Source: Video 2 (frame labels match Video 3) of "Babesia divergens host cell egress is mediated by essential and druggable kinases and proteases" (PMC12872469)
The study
The authors use live microscopy, inhibitors, transcriptomics and gene knockdown to study how B. divergens, a single-celled parasite cultured in human red blood cells, leaves its host cell and invades a new one.

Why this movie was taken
To test whether exposure to extracellular ion conditions affects parasite motility. Infected red cells are in buffer containing saponin (0.0075%), added to lyse the red cell. Left: EC buffer (extracellular-like, 5 mM K+, 140 mM Na+). Right: IC buffer (intracellular-like, 140 mM K+, 5 mM Na+). By the labels, both contain calcium (2 mM). Greyscale, with no fluorescent marker mentioned. Filmed at 37 °C, 4 frames per second; printed clock 00:00 to 00:44 (apparently min:s). The right panel is black in the last frame. No scale bar.

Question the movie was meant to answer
What do the parasites do when the red cell is treated with saponin in each buffer, and do the two buffers differ?

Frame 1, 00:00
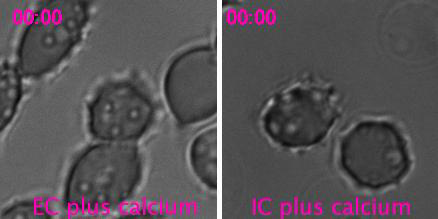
Babesia divergens grows and divides inside human red cells, lying directly in the host cytosol because, as known from other work, its vacuole membrane is lost soon after invasion. The parasite therefore normally sits in high potassium, low sodium and almost no free calcium. In related parasites, calcium-dependent and cGMP-dependent kinases trigger secretion and actomyosin gliding, which drive egress and invasion. Saponin complexes with membrane cholesterol and permeabilises the red cell, so the bathing buffer should reach the parasites suddenly. Both buffers here are labelled as containing calcium, so the comparison asks whether the potassium-to-sodium switch itself adds a signal for motility.

At this moment most host cells are still unlysed: their interiors are dark against the medium, as expected of retained haemoglobin. In the EC buffer, the central cell holds several small, refractile bodies, probably separate parasites, and its neighbour holds a few more. In the IC buffer, one cell contains several such bodies, and the adjoining cell shows one clear candidate near its edge. Many host membranes are angular or spiky, perhaps from early saponin action or from infection and handling. A faint, pale outline beside the IC cells is probably a red cell ghost that has already lost its haemoglobin. Motility cannot be judged from one frame.

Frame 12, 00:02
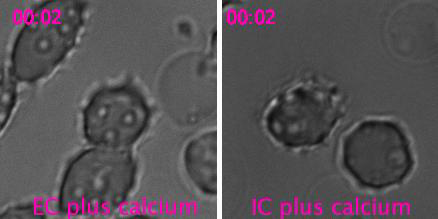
One red cell in the EC buffer, beside the central infected pair, has just lysed. It loses its pointed corner and rounds up within about half a second, then its dark interior fades nearly to the level of the medium over roughly another second and a half. This order suggests that saponin first let in ions and water, so the cell swelled, and then opened holes large enough for haemoglobin to escape. The remaining pale outline resembles the one in the IC buffer, supporting its reading as a ghost.

As the cell fades, a small dark body appears at its upper rim and moves clear of it. This may be a parasite leaving, which would mean very rapid movement after exposure, but outflow or a drifting particle could also explain it. Another dark body remains at the ghost's edge.

The central EC pair and both IC cells stay dark and their parasites keep their places, so those parasites are probably still shielded from the buffer. The buffers cannot yet be compared.

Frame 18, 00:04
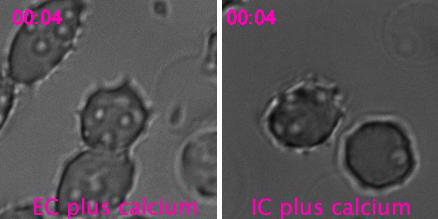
At least one body associated with the lysed EC cell is now travelling in a sustained way, so these are probably *Babesia divergens* parasites switching on motility after the buffer reached them. The body that had stayed at the ghost's edge becomes a distinct, slender form and crosses the ghost to its opposite rim in about 1.5 seconds, its long axis roughly along its path. If a red cell is 6 to 7 µm wide, that is a few micrometres per second. The earlier departing body keeps moving away in a diverging direction, which weakens the outflow or drift explanation, since neighbouring unlysed cells barely shift. Actomyosin gliding is a plausible motor, but whether the second body moves inside the ghost or over its membrane is unclear.

The unlysed host cells in both buffers stay dark, and their parasites hold position. With no fresh IC lysis to match, movement so far tracks loss of the host barrier; the sodium-rich buffer's own contribution remains untested.

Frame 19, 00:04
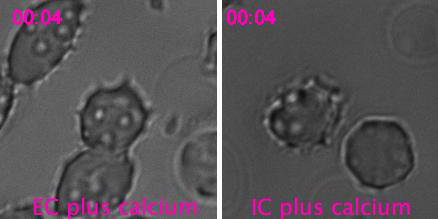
The multi-parasite IC cell now begins to give way, within a second. The side facing its neighbour loses its smooth dark rim and becomes crumpled, and the cytoplasm there lightens slightly, while the opposite side stays dark and keeps its two parasites in place. Saponin has probably started to disrupt the membrane and its support, although most haemoglobin seems to remain. Unlike the EC cell, it shows no clear rounding beforehand. Parasites pushing on the membrane could also distort it, but none is seen leaving.

The candidate parasite in the adjoining IC cell is no longer visible, though its host stays dark and intact in outline. The nearby ghost's edge also blurs, so a focus shift is likelier than escape.

In EC buffer, the slender parasite continues in much the same direction and now lies at or just beyond the ghost's rim, while the other nears the edge of view. This sustained travel fits active gliding. The IC parasites have only just begun to be exposed, if at all, so their stillness is not yet evidence of a buffer effect.

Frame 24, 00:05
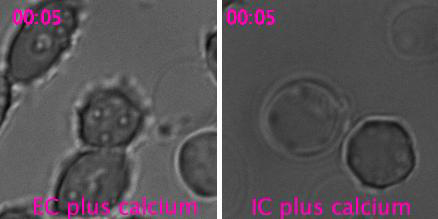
The multi-parasite IC cell loses most of its haemoglobin here, so its parasites are now probably bathed in IC buffer. The crumpled membrane smooths into a circle within about half a second while the dark cytoplasm fades, leaving a pale ghost by 00:05. Water entry probably took up the folds as haemoglobin escaped, much as in the EC cell, although here rounding followed the crumpling. Several faint dark spots are spaced around the ghost's rim, where the host had been spiky. Some may be parasites, which could reverse their contrast once haemoglobin is gone, but others are probably remnants of membrane spikes or folds. No parasite has clearly left, and exposure has lasted under a second.

In EC buffer, the freed parasite changes from slender to compact and shifts only slightly, so its fast travel has slowed. A focus change may contribute to its new shape. The fainter, smaller body near it lies at the lower rim of the lysed EC ghost, where a small bright-centred spot has sat since that host lysed. It is probably the same object, perhaps a third parasite, and it has not travelled. The central EC pair stays unlysed. The adjoining IC cell is also intact, and its candidate parasite faintly reappears, supporting a focus shift.

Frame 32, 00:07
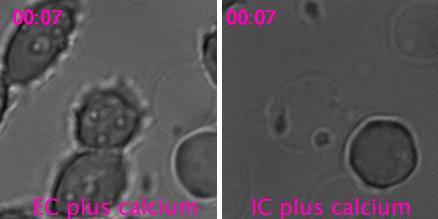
The parasites in the lysed IC cell become motile within about a second of losing their haemoglobin-filled host, so a fall in potassium is evidently not needed to start movement. One pear-shaped parasite crosses the ghost's rim and travels about a red cell's width in under a second, roughly twice the EC parasite's speed here. A second crosses the ghost's disc from its upper part to the opposite lower side, and a third runs down the other side just inside the rim, leaving a fainter body, perhaps a fourth parasite, behind it at the rim. These different routes, beside a still neighbour, argue for active motility over outflow, though outflow could have helped the first one out. The membrane may guide the third parasite, but whether the second moves inside the ghost or over its surface is unclear.

In EC buffer, the freed parasite elongates again and glides past the lower host cell, so its earlier slowing was only a pause. The small dark body at the lysed EC cell's rim stays where it was. Calcium entry could be the trigger shared by both buffers, if the labels are right; parasites already primed to move are an alternative. The unlysed hosts still hold their parasites in place.

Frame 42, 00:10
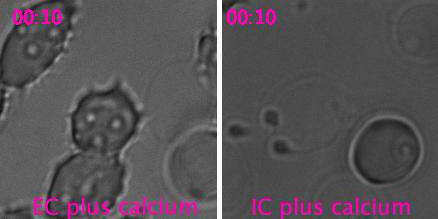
The parasites from the lysed IC cell keep moving well after its haemoglobin has gone, which makes outflow a poor explanation. One leaves the rim as a pear-shaped body, its narrow end trailing toward the ghost, at roughly a few micrometres per second if a red cell is 6 to 7 µm wide. Another lingers, then follows the lower rim with its narrow end behind it. This head-first posture suggests directed gliding, with the ghost membrane perhaps offering a surface to grip. A third parasite is now clear at the rim.

The adjoining IC host changes from angular to circular but stays dark, so it is probably taking up water before lysis; its parasite shows more clearly but holds position.

In EC buffer, the round host at the side pales and its boundary widens within about a second, indicating haemoglobin loss. The freed EC parasite disappears from view, perhaps partly through refocusing, so its motility can no longer be followed. The central EC parasites remain enclosed and in place.

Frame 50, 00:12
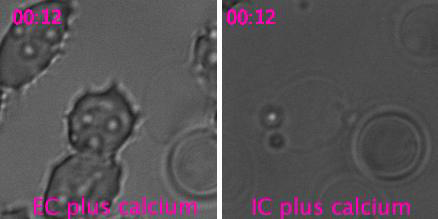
The second infected IC host is now losing haemoglobin, confirming that its earlier rounding was swelling before leakage. It stays circular while its dark interior fades gradually, losing about half its remaining contrast in two seconds and leaving a ringed, paler cell. This leak is slower than in the first IC host, so saponin probably opened fewer or smaller holes. Its parasite, near the far edge until just before the end, is no longer distinguishable. It may have moved or lost contrast as haemoglobin escaped, so its response to IC buffer is not yet known.

The parasites already free in IC buffer behave differently from one another. The leading one glides out of view. Of the two at the old ghost's rim, one draws out a narrow end, almost vanishes, then returns as a compact body with a bright centre. Its neighbour stays dark, so this parasite probably moved in depth or tipped end-on. The neighbour rounds up and nearly stops, perhaps a pause like the one seen in EC buffer, or end-on attachment.

In EC buffer, the side host has paled further, while the central parasites remain enclosed and in place.

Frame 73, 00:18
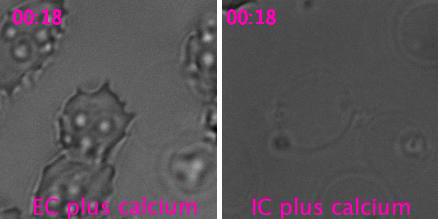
Losing the host barrier does not set every parasite moving, and this now holds in both buffers. In EC buffer, the paling side host, which showed pale lobes inside it at the start, now reveals a bright, lobed body, probably several parasites still joined or clustered. It becomes clear within about a second and stays together for roughly five seconds as the ghost fades. In the second IC host, the remaining dark cytoplasm clears by about 00:14. Its parasite reappears near the far edge and remains there, so it had lost contrast rather than escaped. These still parasites may be immature or mid-division and unable to respond, but slow loss of attachment is also possible.

At the older IC ghost, two parasites stop travelling; one fades almost completely, while its neighbour dims and then returns in place, suggesting focus contributes. The central EC parasites remain enclosed and in position, though their host becomes more scalloped, probably through membrane remodelling by saponin.

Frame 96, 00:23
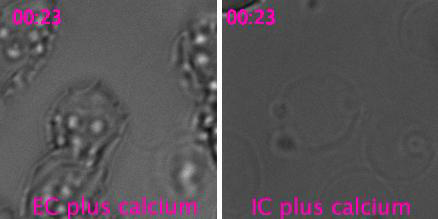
Some parasites that seemed inert after lysis are probably active without travelling. In the EC side host, the three-lobed body holds its form until about 00:21, collapses to one compact bright spot within a second, then becomes lobed and elongated by 00:23. Joined parasites may be turning or rearranging, although a change of focus could exaggerate this. In the second IC ghost, the parasite likewise switches between lobed and ring-like appearances while staying in place, consistent with turning without enough grip to glide. This weakens my suggestion that these parasites could not respond, and again shows no clear buffer difference.

At the older IC ghost, the faded parasite becomes distinct again at the rim, so it had not left. Its dark neighbour stays put, consistent with end-on attachment.

The central EC host loses sharpness along its spiky upper border and looks rounder in the last second, perhaps beginning to swell, though focus also shifts. Its parasites remain enclosed in their relative positions.

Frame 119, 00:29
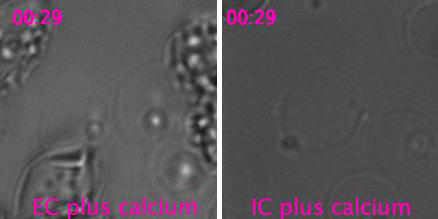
The upper cell of the central EC pair finally lyses, and its parasites scatter almost at once. Its spikes smooth away by 00:24, and by 00:25 it is a round, pale ghost with one distinct parasite at the side facing the infected side ghost. This fits the swell-then-leak sequence seen before. Within the next second that parasite sweeps along the ghost's base to the opposite side, covering about a red cell's width at roughly 5 to 7 µm/s if the ghost is 6 µm wide. It then fades beside the former host. The speed matches the fastest parasite in IC buffer. Meanwhile the ghost's outline fades until it is barely traceable, although neighbouring cells stay visible, so it probably loses contrast rather than breaking up.

A second parasite emerges in the gap toward the infected side ghost and covers roughly 2 to 3 µm in a second. It slows within the very faint outline of the first EC host to lyse, so it may have met that ghost. A third appears at the near corner of the lower host in the last half second. All three probably come from the upper host and take different routes, which outflow alone would not explain.

The lower EC host keeps its outline and internal bodies, but it is too far out of focus for its haemoglobin to be judged.

In IC buffer, the dark parasite holds its place at the rim, its companion fades again, and the second ghost's parasite stays put. These parasites were freed much earlier, so their stillness may reflect time since release rather than buffer.

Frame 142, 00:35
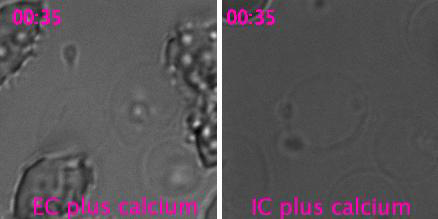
A parasite, probably one just released from the upper EC host, glides in bursts, so motility in EC buffer outlasts the lysis itself. It leaves the edge of the unlysed lower host, covers about 3 to 4 µm in a second, and nearly stops for about four seconds. Then it moves off again at about 4 µm/s, pear-shaped with its narrow end trailing. The restart after a pause, while nearby hosts stay put, argues for active gliding over outflow and matches the head-first posture seen in IC buffer. Free *B. divergens* merozoites are known to move at about 3 µm/s, to be pear-shaped, and to have a wide apical end [PMC6148197], so the blunt leading end is probably the apical one.

The other moving EC body has nearly stopped, shifting only about 1 µm over the whole interval. The faint ring around it is the ghost of the first EC host to lyse, whose outline has persisted beside the side host. This parasite has therefore probably stopped on or inside another cell's ghost, perhaps by attaching to it.

In IC buffer, the faded rim parasite reappears in place and then dims as the ghost outlines sharpen and soften, so focus, not movement, explains this. Its dark neighbour does not travel. The lower EC host is back in focus and still dark, so it remains unlysed. Freshly freed parasites move in both buffers, whereas long-freed ones largely stay put.

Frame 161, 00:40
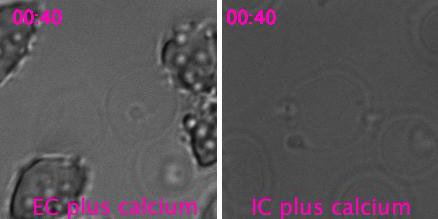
Motility in EC buffer continues in the pear-shaped parasite, which covers roughly 3 to 4 µm in about a second and leaves view by about 00:36, a speed like that of its earlier bursts. Its departure leaves no parasite clearly travelling in either buffer.

The parasite within the first EC host's ghost fades from a bright-centred body to a pale ring and makes almost no net movement. Its fading coincides with a focus change, and the ghost's now complete outline supports the reading that the parasite is on or inside it. In IC buffer, the two parasites on one side of the rim keep their places, and the darker one briefly shows a thin extension along the membrane, consistent with continued attachment. The small bright body where the two IC ghosts meet sharpens again by 00:36. It has been faintly present there since the second host lysed, so it is probably a fixed knot of membrane or an attached parasite rather than a new arrival.

The lower EC host remains unlysed. In the crenated EC hosts, the many bright spots also stay fixed, and some may be membrane spicules seen end-on rather than parasites, so my earlier parasite counts are uncertain.

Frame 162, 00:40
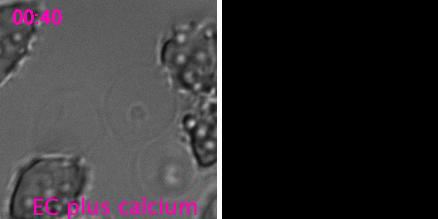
Neither buffer gives new evidence of movement, because this interval lasts only about a frame and the IC recording has ended. In EC buffer, the ring-like parasite keeps its place within its faint ghost. The body in the infected side ghost looks slightly more lobed, but it stays put and focus could account for that. The lower EC host still retains its dark haemoglobin, so its contents remain untested.

A very faint circular outline above that host lies where the upper EC cell lysed, supporting the view that its ghost persists with very low contrast.

Taken together, parasites travelled soon after host lysis in both buffers, so a shift to low potassium and high sodium is not required for motility here. Calcium entry is the stronger candidate for a shared trigger. In the companion recording labelled as lacking calcium, parasites in four lysed hosts shift a little inside their ghosts but none leaves over 10 seconds or more. With so few lysed cells, parasite stage could still explain that difference, and smaller differences between the buffers cannot be excluded.

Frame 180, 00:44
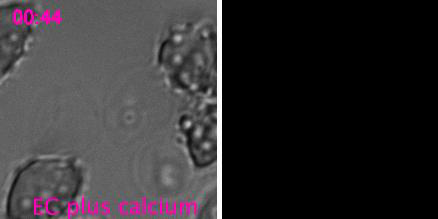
The parasite associated with the first EC host's ghost still makes no clear journey, but it probably changes orientation or depth. Its pale ring weakens until it is barely traceable at about 00:42 to 00:43, then returns by 00:44 as a smaller ring, within about half a micrometre of its old place once the slow drift shared by the neighbouring cells is allowed for. A fainter spot now lies beside it, perhaps a second parasite or the other end of the same one. The ghost's outline weakens too, so refocusing could explain much of this, and it does not show renewed gliding.

The cluster in the infected side ghost briefly looks like a single elongated body at about 00:42 and is lobed again by 00:44, but it stays put, about 34 seconds after its host began to pale. Loss of haemoglobin alone has therefore not dispersed it. The lower EC host is still dark after 44 seconds in saponin; such uneven lysis probably reflects differences in membrane cholesterol or local saponin exposure.

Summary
*Babesia divergens* grows in the red cell's cytosol, shielded from the buffer until saponin permeabilises the host membrane. Lysis usually ran the same way: host cells rounded, consistent with water entry, then lost haemoglobin within seconds and left pale ghosts. In EC buffer, one host lysed at about 00:02, a side host paled from about 00:10, and the upper cell of the central pair lysed at 00:23–00:25. In IC buffer, one host lysed at 00:04–00:05 and another leaked gradually from about 00:10 to 00:14. In three of these five hosts, parasites moved within a second or so of haemoglobin loss, typically at about 3 to 4 µm/s and in bursts at about 6 µm/s or more (assuming a ghost 6 µm wide), with similar fast bursts in both buffers. Free merozoites are known to move at about 3 µm/s [PMC6148197]. Their pauses, restarts and diverging paths while neighbouring cells stayed put suggest active gliding rather than outflow. Not all responded: the parasite in the second IC ghost and the cluster in the EC side ghost never travelled. Parasites in unlysed hosts held position. Clear travel ended by about 00:12 in IC buffer and 00:36 in EC buffer, where a later lysis released fresh parasites.

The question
Largely. Some parasites became motile soon after host lysis in both buffers, while others stayed in place, so a switch to low potassium and high sodium is not required. This contrasts with *Plasmodium falciparum* merozoites, where low potassium alone raises calcium and triggers microneme secretion [PMC2816683]. EC movement shows best at 00:02–00:10 and 00:25–00:36, IC movement at 00:05–00:12. No consistent buffer difference appears, but only three EC and two IC hosts lysed, at different times, and the IC recording ends at about 00:40, so smaller differences remain possible. The movie alone cannot identify the trigger. However, the companion file captioned "with calcium" is labelled "no calcium" in both panels, so the two files were probably exchanged and this movie probably contains calcium. In that companion, no parasite left its ghost in four lysed hosts over about 10 to 26 seconds, in either buffer. This supports external calcium as a requirement for leaving, though cells are few and parasite stage is unknown.

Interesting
1. Freed parasites move in bursts, then stop at ghosts in both buffers: two at the IC ghost's rim, and one on or inside the ghost of the first EC host, apparently after leaving a different cell. They may be attaching to membrane, as before invasion, or running down a transient signal or energy supply. The stopping is fairly certain, the cause and the EC parasite's origin less so. Offering intact red cells or inert beads, with calcium and ATP reporters, could separate these.

2. The lobed body in the EC side ghost stays together from about 00:12 to 00:44, despite haemoglobin loss. It may be an unfinished division, so competence to move could depend on stage; paired and fourfold attached forms are known in this species [PMC6148197]. I am moderately sure it stays put, less sure it is several joined parasites. DNA and membrane dyes, with lysis of synchronised stages, would test this.

3. Travelling parasites in both buffers look pear-shaped with the narrow end trailing (for example 00:35). This suggests polarised gliding led by the wide apical end. Few cells show it and focus varies, so confidence is moderate. An apical marker would identify the leading end, and actin or myosin inhibitors would test the motor.

